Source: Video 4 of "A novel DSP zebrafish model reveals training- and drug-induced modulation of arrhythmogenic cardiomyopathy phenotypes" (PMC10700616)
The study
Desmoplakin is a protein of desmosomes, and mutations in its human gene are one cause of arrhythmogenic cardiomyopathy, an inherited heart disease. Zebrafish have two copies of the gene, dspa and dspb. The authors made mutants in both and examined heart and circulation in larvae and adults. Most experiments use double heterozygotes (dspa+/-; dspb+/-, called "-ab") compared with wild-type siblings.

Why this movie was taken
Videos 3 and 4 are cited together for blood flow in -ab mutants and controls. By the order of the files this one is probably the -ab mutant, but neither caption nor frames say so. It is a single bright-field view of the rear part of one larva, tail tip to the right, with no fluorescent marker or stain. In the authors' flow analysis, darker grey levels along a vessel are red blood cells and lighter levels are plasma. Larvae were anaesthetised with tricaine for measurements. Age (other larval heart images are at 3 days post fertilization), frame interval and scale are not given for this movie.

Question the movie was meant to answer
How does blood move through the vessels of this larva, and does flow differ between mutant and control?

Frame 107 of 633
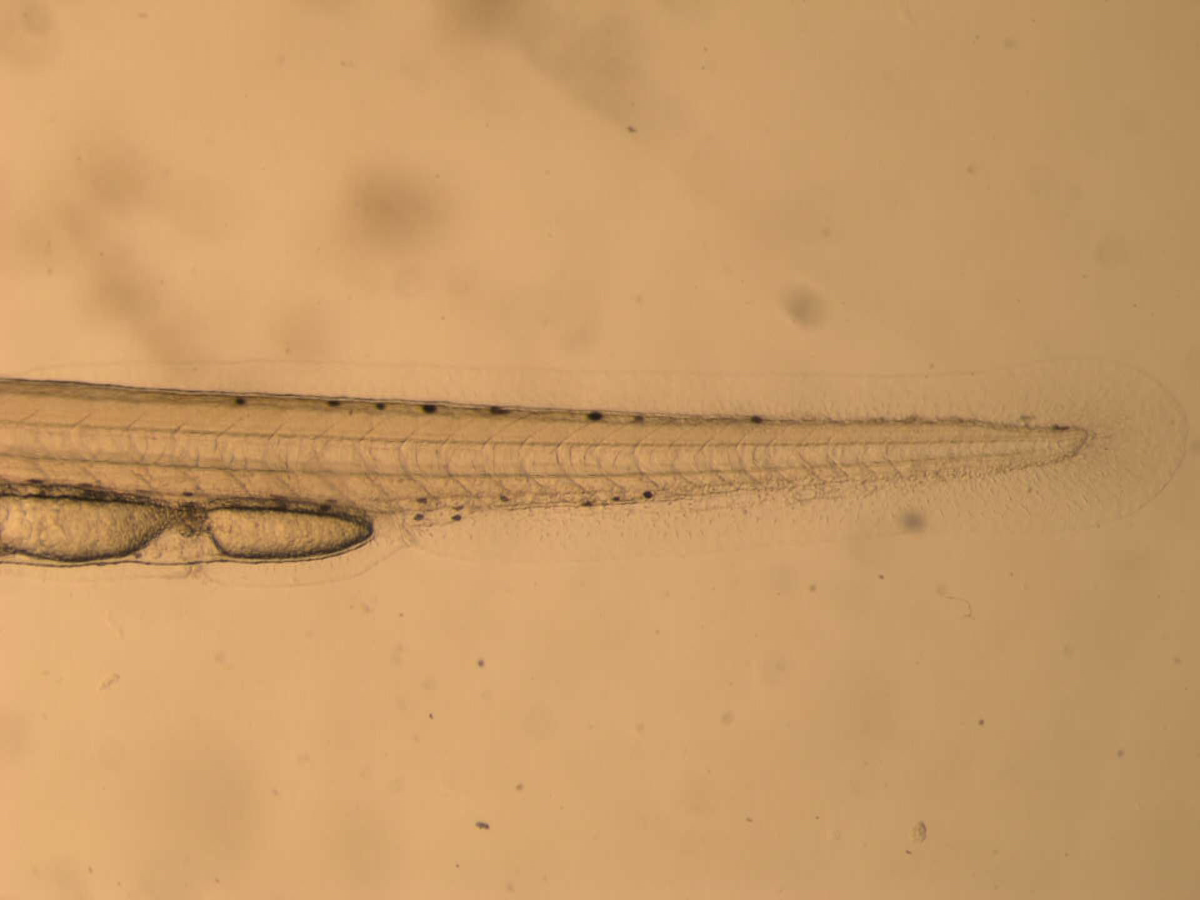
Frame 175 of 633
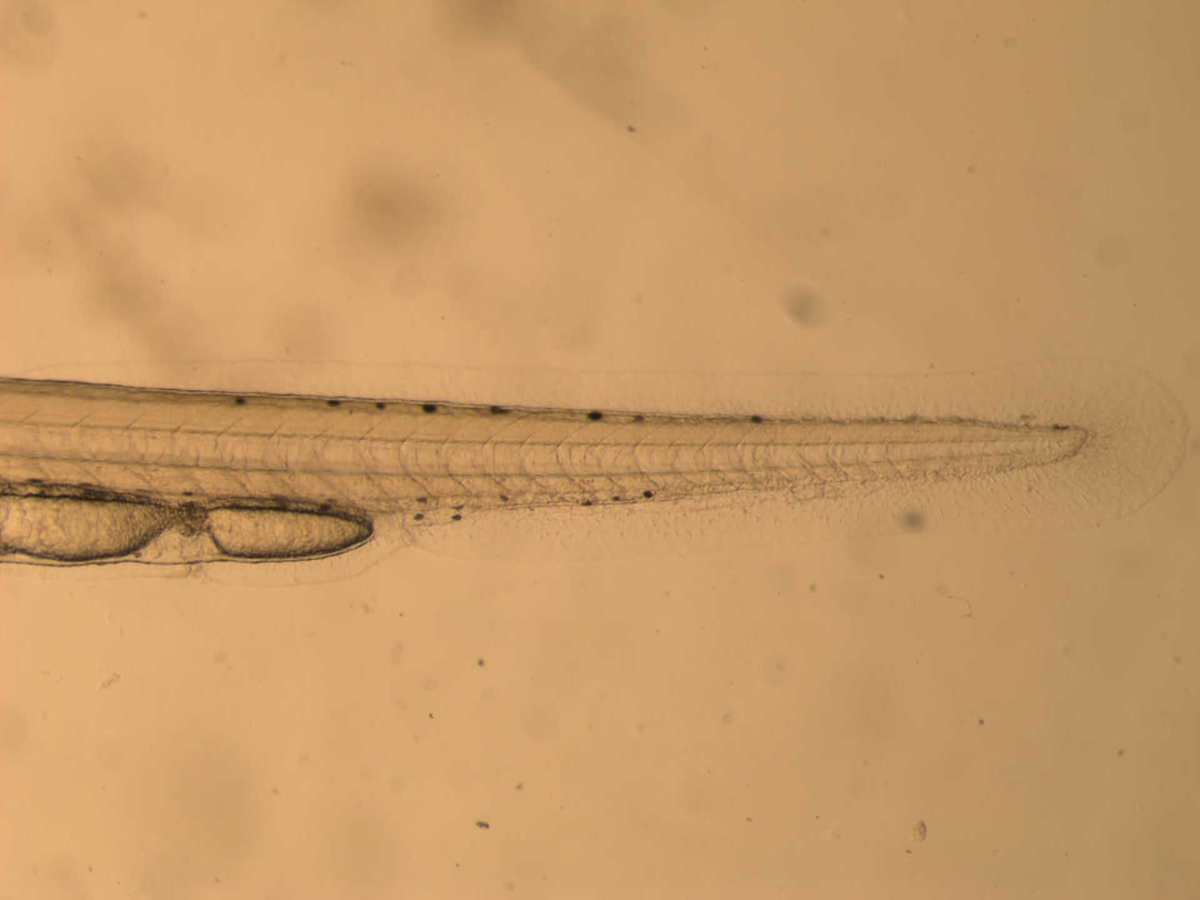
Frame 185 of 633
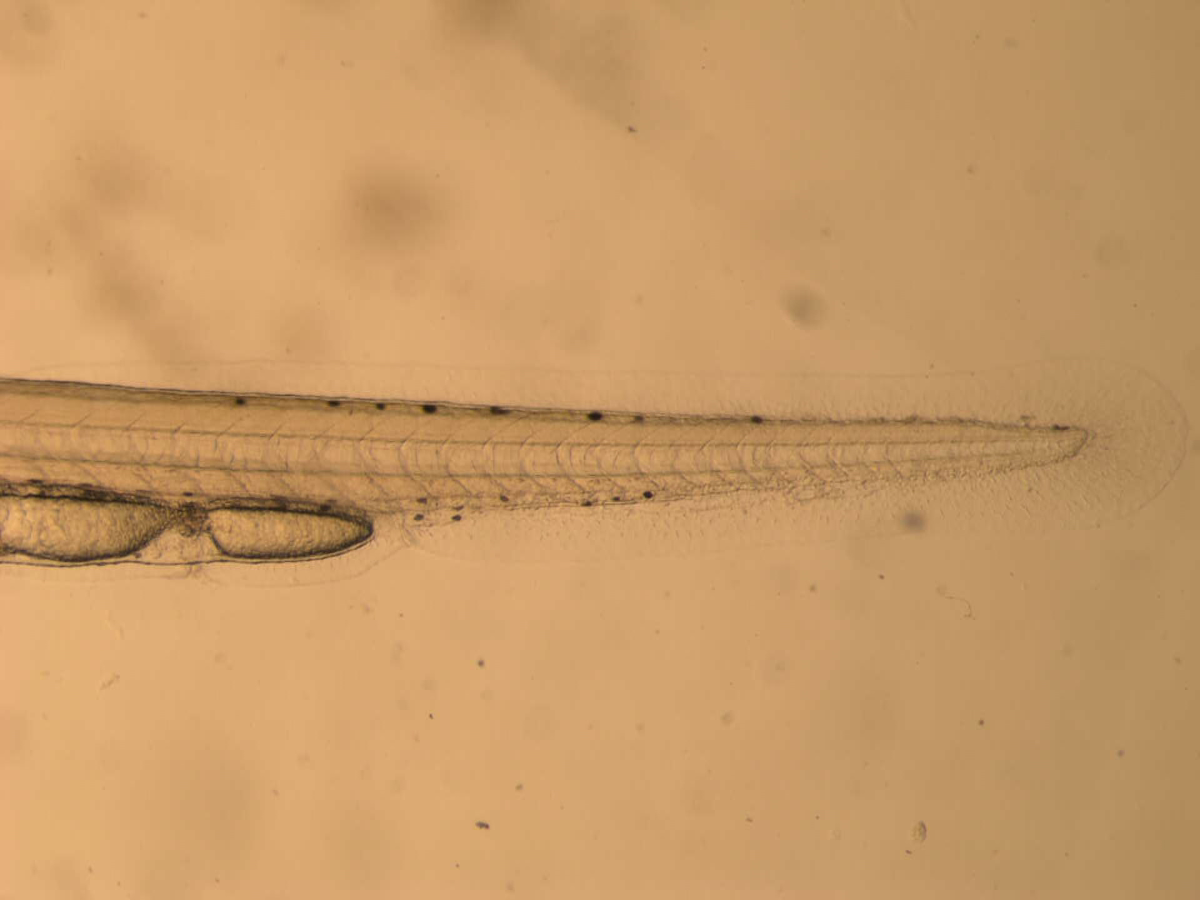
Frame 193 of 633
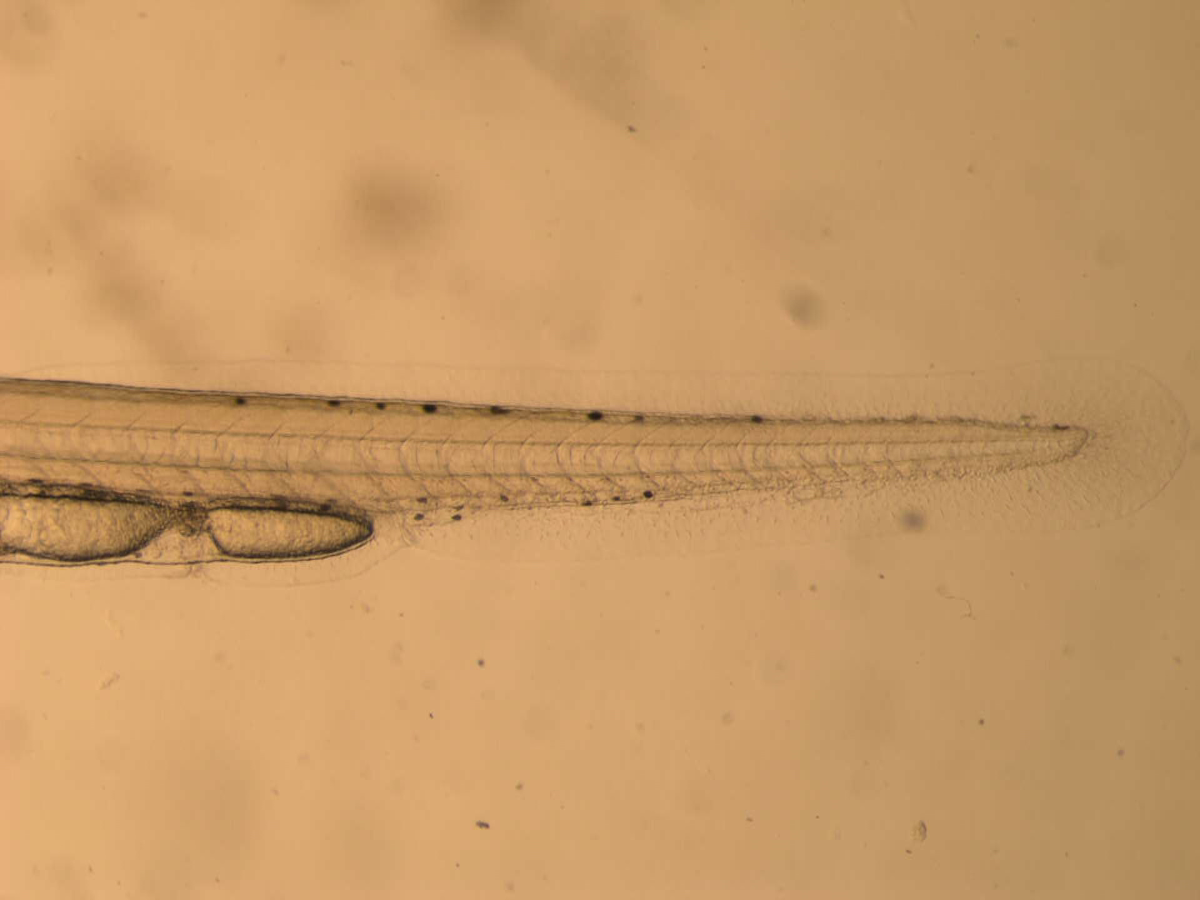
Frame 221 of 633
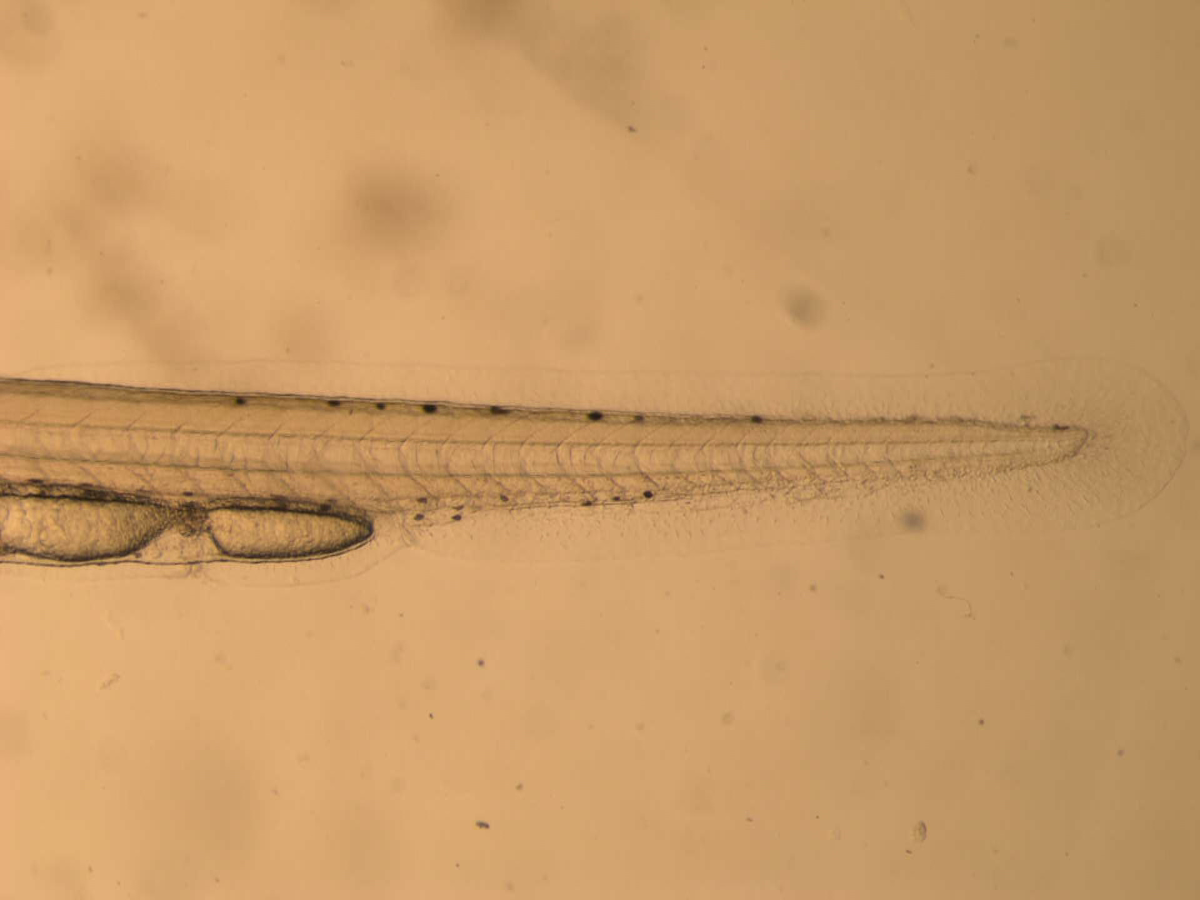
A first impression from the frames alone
A train of packed red cells with a recognisable leading edge travels round the tail circuit behind plasma-rich blood. Seen, from the notes: the leading edge passes the yolk end near frame 50 and reaches the turn near frame 370, about 30 beats later. The packed cells then fill the vein in order. Known: repeated passage through heart and branches tends to mix blood, and velocity differences across a vessel tend to spread a front. A long cell-poor stretch followed by a coherent cell-rich one is therefore not the expected steady state. Inference: the cells were probably held up upstream, in the heart, over the yolk or in the trunk vessels, and released shortly before or during recording. The movie may show the circulation out of steady state, so flow measured from grey levels would depend on when the recording began.

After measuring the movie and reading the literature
A train of red cells circling the tail
In one slow-flowing fish larva, probably the desmoplakin mutant, a crowd of red blood cells with a clear front edge travelled down the tail artery behind sparse blood and then began to fill the tail vein, while the one other larva filmed kept a steady crowd of cells throughout.

What cannot be shown comes first. The heart and yolk vessels are not filmed, neither larva's genotype is labelled, and this is one train in one larva. The cause is therefore inference.

The observation itself holds. When the tail artery is straightened and stacked over time, each red cell draws a diagonal line, and the lines bunch into a dense band with a sloping front. The front is at x=350 in frame 1, passes the yolk end (about x=380) within 30 frames and reaches x=934 near frame 361, moving 1.6 px per frame, as do the cells. A line beside the artery stays blank, so focus and drift are excluded. At a fixed point in mid-artery, cell cover rises from 0.09 to 0.54. From about frame 400 the distal vein fills, from under 0.14 to 0.44, and later part of the middle vein. Further along, at x 400-600, nothing rises, so the train does not complete the circuit.

Three measurements limit the story. The front's sharpness was beaten by one of ten shuffled patterns. A dense cluster was already in the vein at the start, and the artery entrance is nearly empty late on: the blood is lumpy rather than switching once. But the packet is larger than small chance clumps explain: at most 6 of 1,000 shuffles match with blocks up to 80 px, against 10-92 of 1,000 with 160-px blocks.

Was the circulation out of steady state? For cell number in the tail, yes: cover rises in artery and distal vein at every threshold tried. Uneven return from upstream fits the paper's remark that some mutant hearts hold accumulated blood cells or none, but handling or anaesthesia would fit too. Persistence of the packet needs little explanation, since flow is slow and no clear cell flow shows in side vessels.

The warning about flow measurement is only partly right. Speed does not follow cell density consistently (r from -0.43 to 0.45), though I did not run the authors' own algorithm. Cell flux would depend on start time.

Video 3, the one other tail movie, is steady. The measure can detect a strong artificial front there, but one fish against one says nothing about genotype.

In the text, legends and figures read, the paper does not report the train; the Suppl. Fig. 9 image could not be opened. The nearest opened paper, on heg1 mutants, reports static accumulation with slow flow. What remains new is a description of a moving packet in one larva. Deciding test: film heart, yolk and tail together for minutes in genotyped siblings.

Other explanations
1. Focus, lighting or drift: <0.02. The band moves at cell speed and the control line is blank.
2. Chance gathering of independent cells or clumps, no hold-up: about 0.15 (lowered from 0.25). Against: at most 6 of 1000 shuffles with blocks up to 80 px. For: 10-92 of 1000 with 160-px blocks, and 1 of 10 on front sharpness.
3. Handling or anaesthesia transient in any genotype (a pause before filming lets cells settle, restart sends sparse blood first): about 0.2; untested, since nothing before frame 1 is filmed. A flow stall at f149-161 is seen, but the front was already at x about 600, so that stall did not make this train.
4. Cells lodged in the caudal plexus and released: <0.05 for the arterial train, which enters from upstream; possible for small vein clusters near the loop at x 790-880.
5. Normal variation, equally frequent in wild types: not excluded, and overlaps with 2 and 3. One comparison larva only. Video 3 is steady (artery 0.42-0.55, 0.52-0.67, 0.59-0.76 at three sites; vein 0.71-0.81). The measure can see a front there: removing 80% of cell darkness ahead of an artificial front made occupancy step from about 0.1 to about 0.5-0.7 at speeds of 4 and 8 px/frame. Weaker fronts were not tested. Darkness max/min in 25-sample bins is 1.31-1.33 in Video 3 (bins 25 file frames) and 1.77-2.59 in Video 4 (bins about 50), so Video 3 is the steadier even with shorter bins.

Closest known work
Nearest opened: PMC7696531 (heg1 dilated-heart mutant, passages read): blood accumulates in the heart, cardinal vein and tail vein with slow flow. Same: uneven red-cell distribution with a weak heart. Different: static congestion, no moving packet.
PMC10700616 (source, passages read): same movie, reduced velocity, accumulated or absent blood cells in the heart; no train.
PMC10721208 (passages read): hematocrit variation is typical of 2 dpf embryos and is varied between fish by gata1 knockdown; not a front within one fish.
PMC9251365 (passages read): maps hematocrit and velocity in trunk vessels at 2-6 dpf; no trains in the passages read.
PMC2664803 (passages read): beat rhythm from caudal movies; no density front found.
PMC5054008 (passages read): cell model of the caudal plexus; no train found.
PMC11480766, PMC5937607, PMC6941945 (abstracts only): cell trains or uneven hematocrit in models and devices; different cause and scale.
Left as new: only the description, in one larva, of a travelling high-density packet and of the tail's net gain of cells during filming. Ten searches, open-access only.

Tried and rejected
Focus or drift as cause: rejected. Largest step at each fixed x as a front finder: too noisy, order not monotonic, replaced by path search. Front sharpness as proof: fails, 1 of 10 nulls higher; replaced by the 400-px lumpiness test. The f149-161 stall as origin: rejected on timing. Density controlling flow speed: no consistent correlation. Arrhythmia: not testable, 65 of 316 kept steps repeat a frame. Saturation as the reason Video 3 looks steady: rejected for strong fronts only. Video 3 speeds: weak correlations (artery about 0.38, vein 0.47), so 'slower flow in Video 4' is approximate.

